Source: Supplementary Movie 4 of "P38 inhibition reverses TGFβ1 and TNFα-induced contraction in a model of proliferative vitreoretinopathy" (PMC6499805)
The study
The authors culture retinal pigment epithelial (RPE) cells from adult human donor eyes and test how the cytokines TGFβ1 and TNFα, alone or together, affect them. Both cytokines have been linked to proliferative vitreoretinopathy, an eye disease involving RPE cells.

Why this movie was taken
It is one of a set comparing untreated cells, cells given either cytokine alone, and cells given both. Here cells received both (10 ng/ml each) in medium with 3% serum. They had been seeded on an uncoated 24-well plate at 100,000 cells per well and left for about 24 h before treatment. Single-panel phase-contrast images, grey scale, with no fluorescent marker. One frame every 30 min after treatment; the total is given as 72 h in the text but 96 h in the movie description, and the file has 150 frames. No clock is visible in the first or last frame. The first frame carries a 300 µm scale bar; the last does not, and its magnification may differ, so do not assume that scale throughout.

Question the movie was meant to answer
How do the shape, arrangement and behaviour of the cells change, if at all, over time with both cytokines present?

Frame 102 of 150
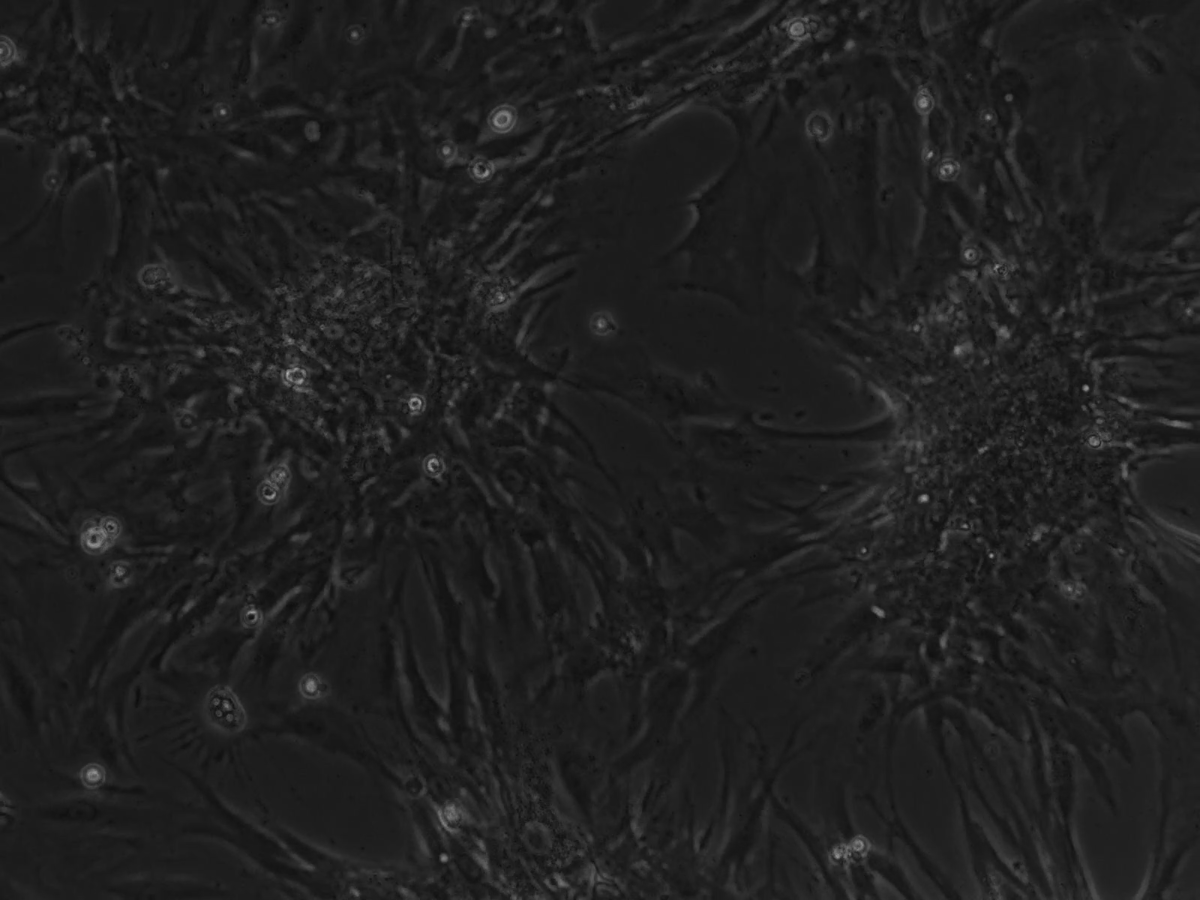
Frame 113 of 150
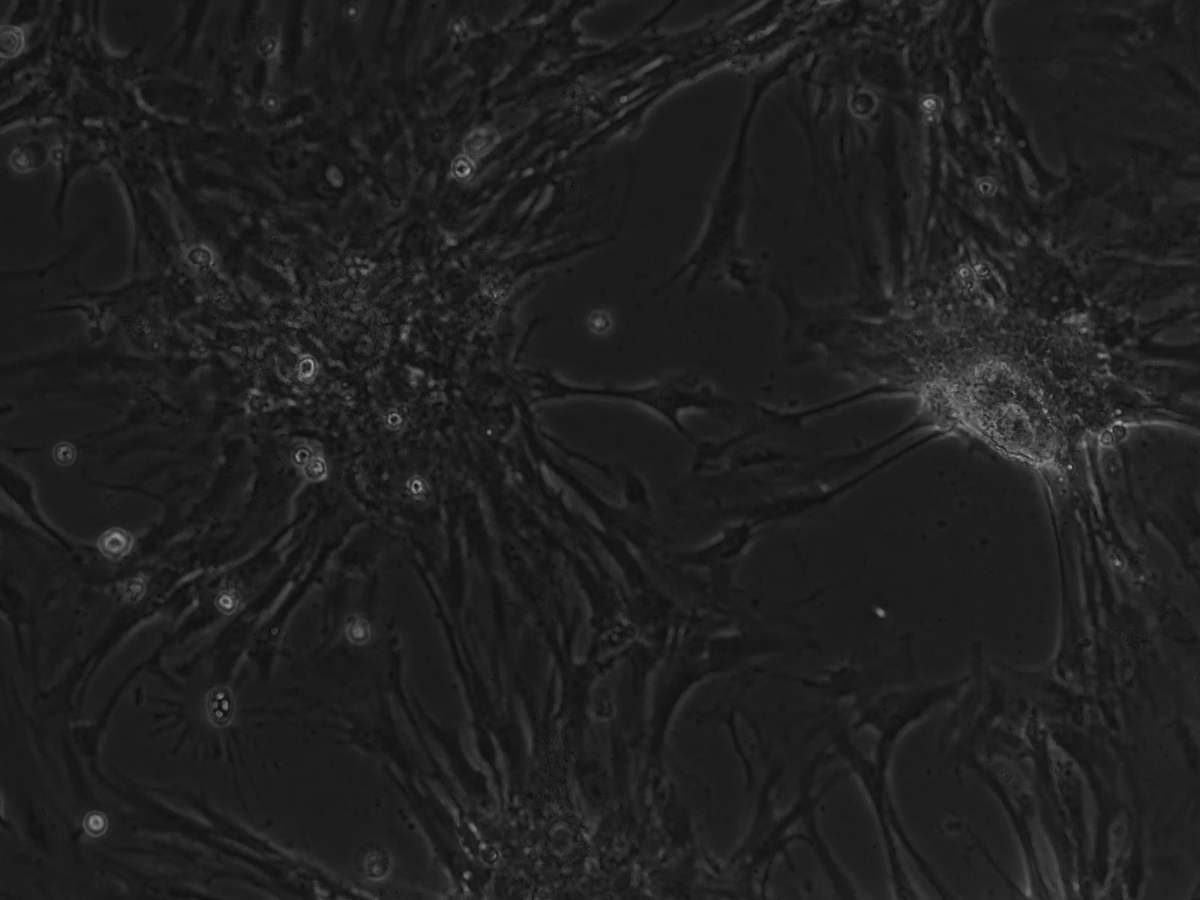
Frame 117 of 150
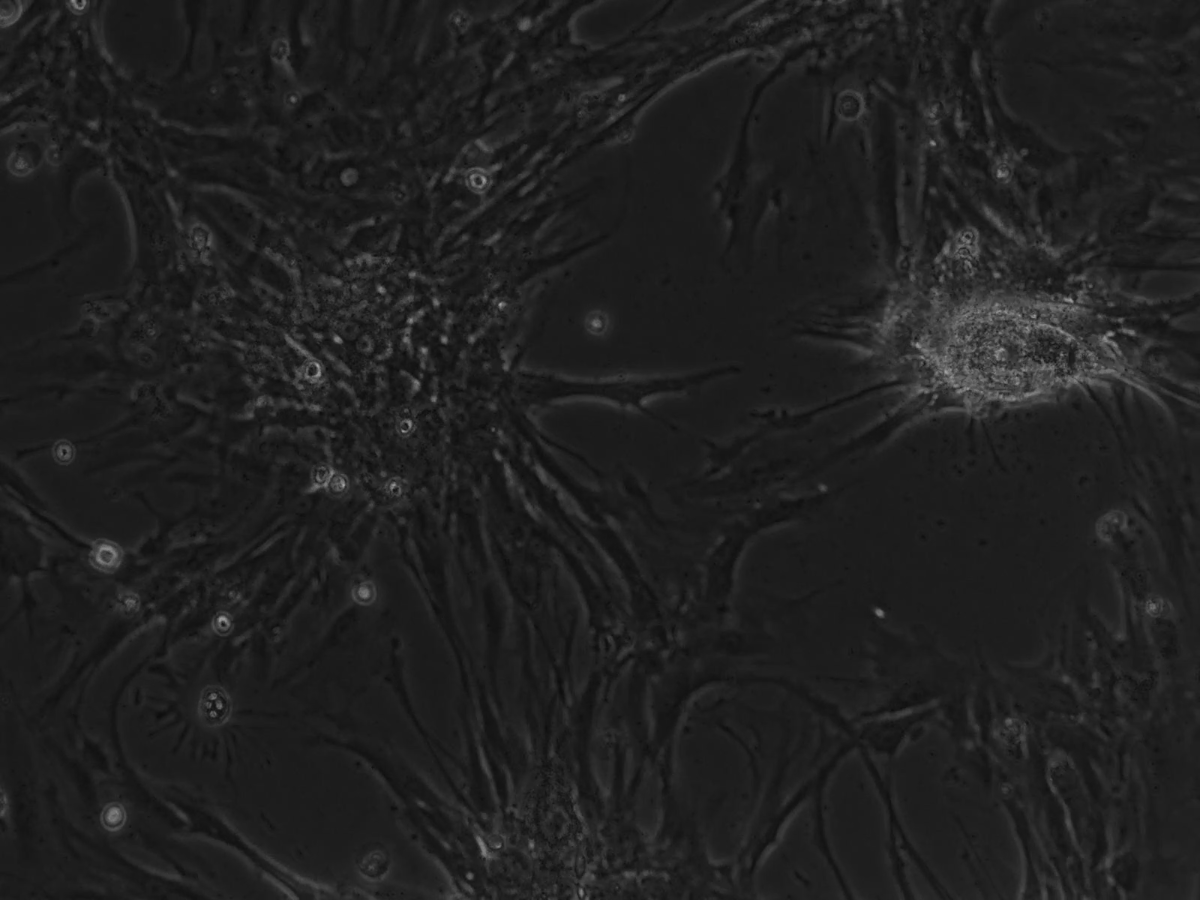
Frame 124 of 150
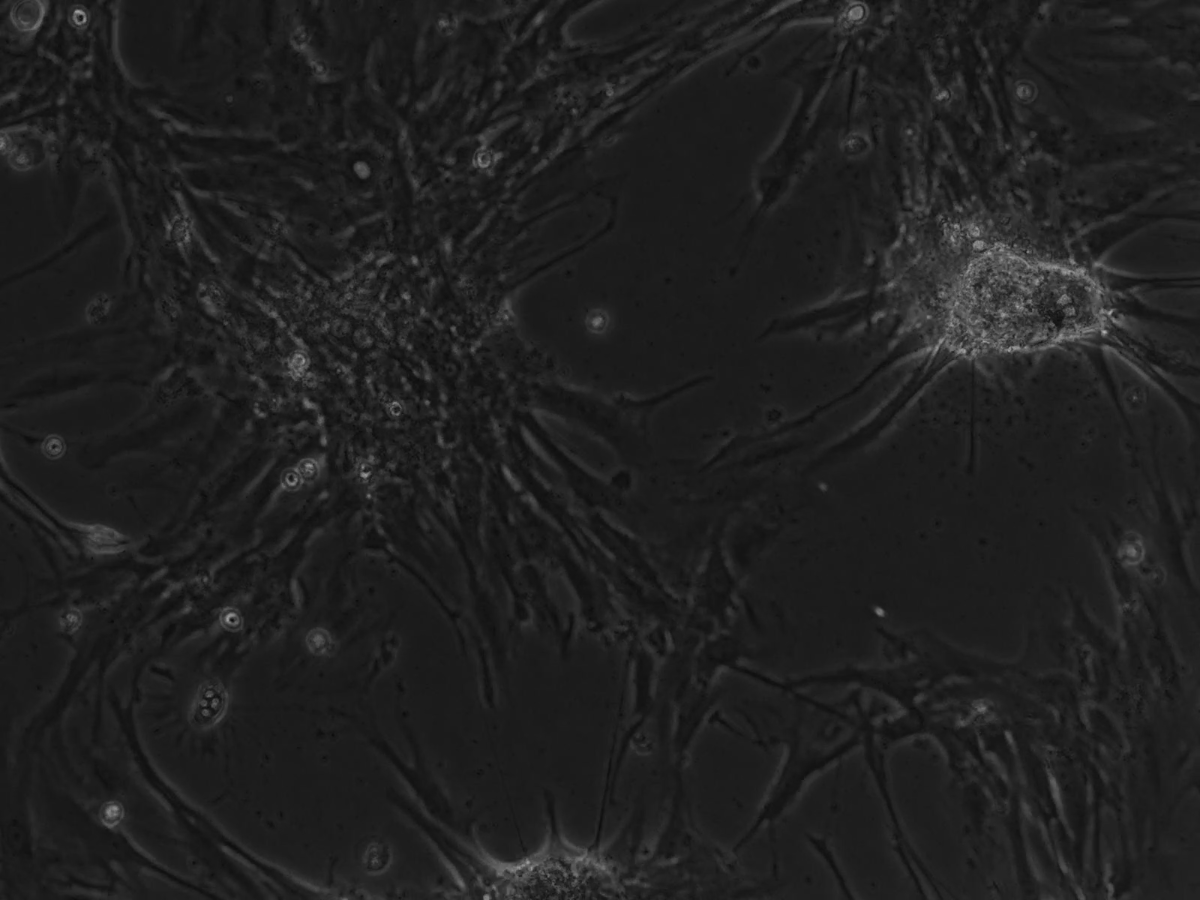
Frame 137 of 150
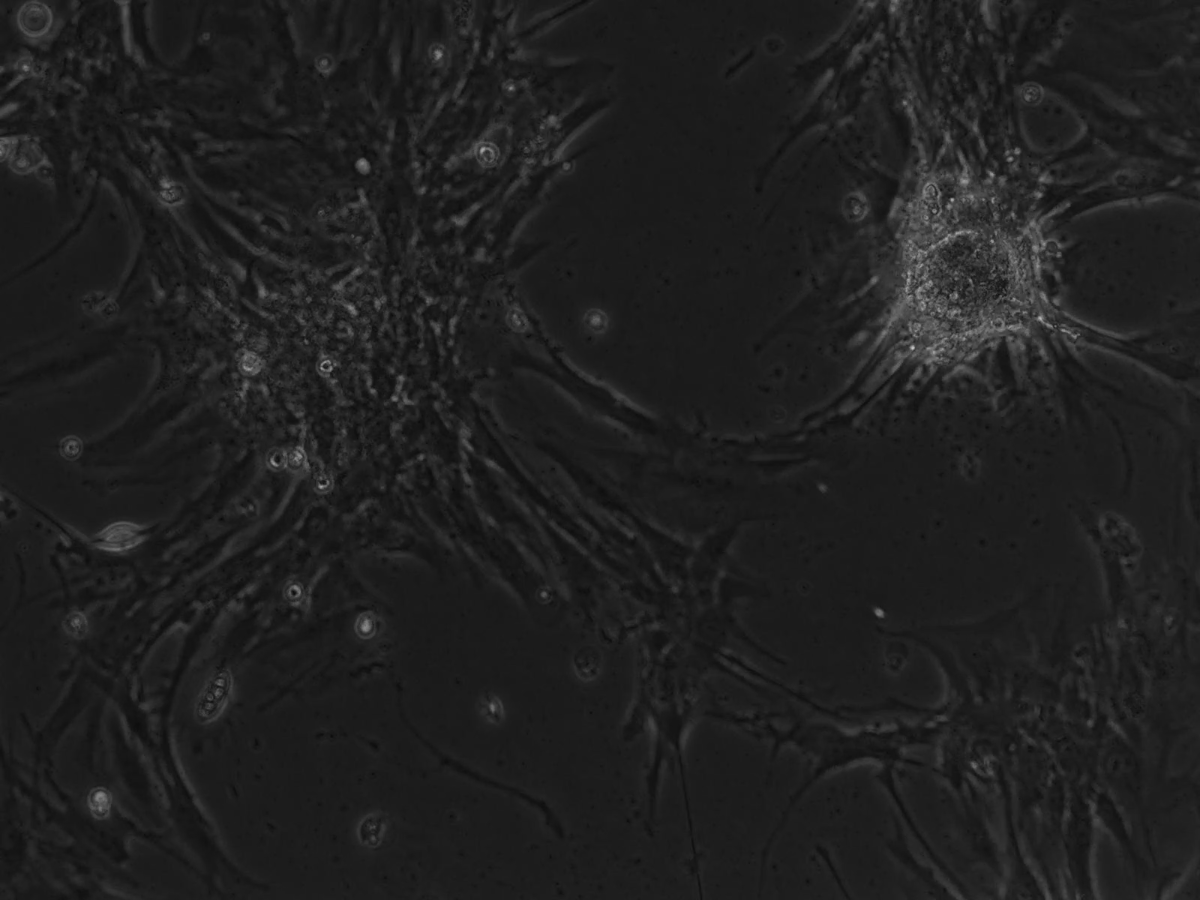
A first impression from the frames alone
The aster loads for hours, then fails in sudden steps, with one lost anchor followed by another. The aster packs slowly until about 54 h, its lower margin draws into a wedge by 55 h, a thread is lost by 56 h, and the lower cable is gone by 57.5 h with retraction on both sides of the break. Inference: load passes to the surviving anchors, giving fracture-like serial failure. Progressive loss of adhesion without rising tension remains an alternative.

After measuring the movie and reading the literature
Shrinking cell mass tears loose strand by strand
In eye cells treated with two inflammatory signals, a shrinking clump ripped off the dish in about one and a half hours as its anchoring strands gave way at different times, with a smaller second rip about two hours later; whether losing one strand makes the next fail was not tested.

What could not be tested comes first: nothing here shows that loss of one anchor makes the next one fail. That needs force maps, a cut cable and minute-scale frames.

The event itself is real. In human RPE cells given TGFβ1 and TNFα, the right-hand mass condenses for hours and its lower side then comes off the plastic, in a field steady to about a pixel. From about frame 107 the lower-left edge peels back. By frames 110-111 the margin is a wedge held by thin strands; one thread is gone by 112, another by 113, and the right-hand cable, thin and stretched, by 116. The stumps then shorten and round, so the strands were probably under tension.

There is one burst and one smaller step. Bare area grows 2.1, 3.6 and 2.6 points in successive frames against noise of 0.36, and the margin rises up to 95 px, about 160 µm, in 30 min before slowing. When the cable goes, the right half of the margin moves 38 px and the left half 4; right-half steps on either side are 11-19, and later ones at most 8. Bare area alone would not single out that second step, and some columns were already retreating in jumps before the burst.

Strands were lost at different times in 4 of 4 events looked at closely, all with both cytokines, but clear neighbour order was seen in only 2 of 4: this mass and a bridge in Movie 5, by eye. A second mass in Movie 4 lost left and middle strands close together, and in Movie 6 two cables went in one sampled interval. No mass or tear was seen in sampled frames of Movies 1-3.

Tension-driven tearing is therefore likely, helped by the paper's finding that blebbistatin or W-7 abolishes the masses. Serial load transfer is a guess at about 40%: one edge receding to the upper right would meet strands in the same order, and anchors on the other flank hold about 10 h.

The paper already reports 'discrete, almost rhythmic spurts, eventually ripping cells off the plate'; its figures of masses are stills. The nearest work, on smooth muscle sheets, describes strained cells tearing off, tension release and stepwise opening, modelled as brittle fracture. What is left is the order and step sizes in one RPE mass, and the arrest at one flank: a new case of a known kind.

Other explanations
1. One receding edge without load transfer (about 35%): a mass moving up and right meets strands in left-to-right order anyway. For: monotone front, continued 11-19 px per frame movement between steps. Against: the local 38 px step. Not excluded.
2. Falling adhesion without rising tension (about 15%): no force readout excludes it. Against: losses cluster at frames 109-113 while left anchors persist, so adhesion would have to fall locally. May act together with tension.
3. Burst of contraction of the whole mass (about 10%): the paper says clusters contract synchronously and in spurts. For: two Movie 6 cables lost in one interval. Against: left half moves 4 px when the right moves 38.
4. Drift, focus or splice: rejected. Brightness of the mass after frame 112 is phase halo and is not read as force.

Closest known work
Nearest: PMC10008632 (opened; smooth muscle sheets to clusters, 2023). Same: contractile multilayer sheet opens a hole, strained cells over it tear off and release tension, edge speed peaks near 150 µm/h then falls below 20, hole opens in phases of about one cell length, modelled as brittle fracture; then part of the aggregate tears off and rounds up. Differs: smooth muscle, no cytokines, phases of 5-10 min, no account in the passages read of named anchoring strands failing in order. Left as new: the sequence and step sizes in cytokine-treated RPE, and that the tear stops at one flank, in one mass.
PMC11525174 (opened in passages): cracks in stretched epithelia start mostly at free edges and run with rapid phases and pauses; suspended, externally stretched.
PMC6499805 (opened, source): spurts and ripping.
PMC6398478 (not opened; abstract): contractile stress detaches MDCK layers. PMC2925891 (not opened; abstract): cooperative bond clusters, molecular scale.

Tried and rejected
Texture mask of the aster: area falls from about 110,000 to 60,000 px (frames 106-117), but its edge and centroid jump as strands join it. Bare-area steps in Movie 5 (+0.6, +1.2, +0.7 points, frames 90-92, noise 0.34) are matched by values early and late in that movie. Row fronts across the Movie 5 bridge were unstable under the uneven lighting and gave no usable front, so the order there rests on images. Rows 520 and 640 in Movie 4 were broken by debris and lower cells. Movies 1-3: largest bare-area increments after frame 20 are 0.9, 0.7 and 0.2 points, all at frames 26-32 while cells were spreading. Movie 6 frames look repeated in the file (403 and 405; 409 and 411), so its intervals were not converted to hours. No recoil-time fit: too few frames.

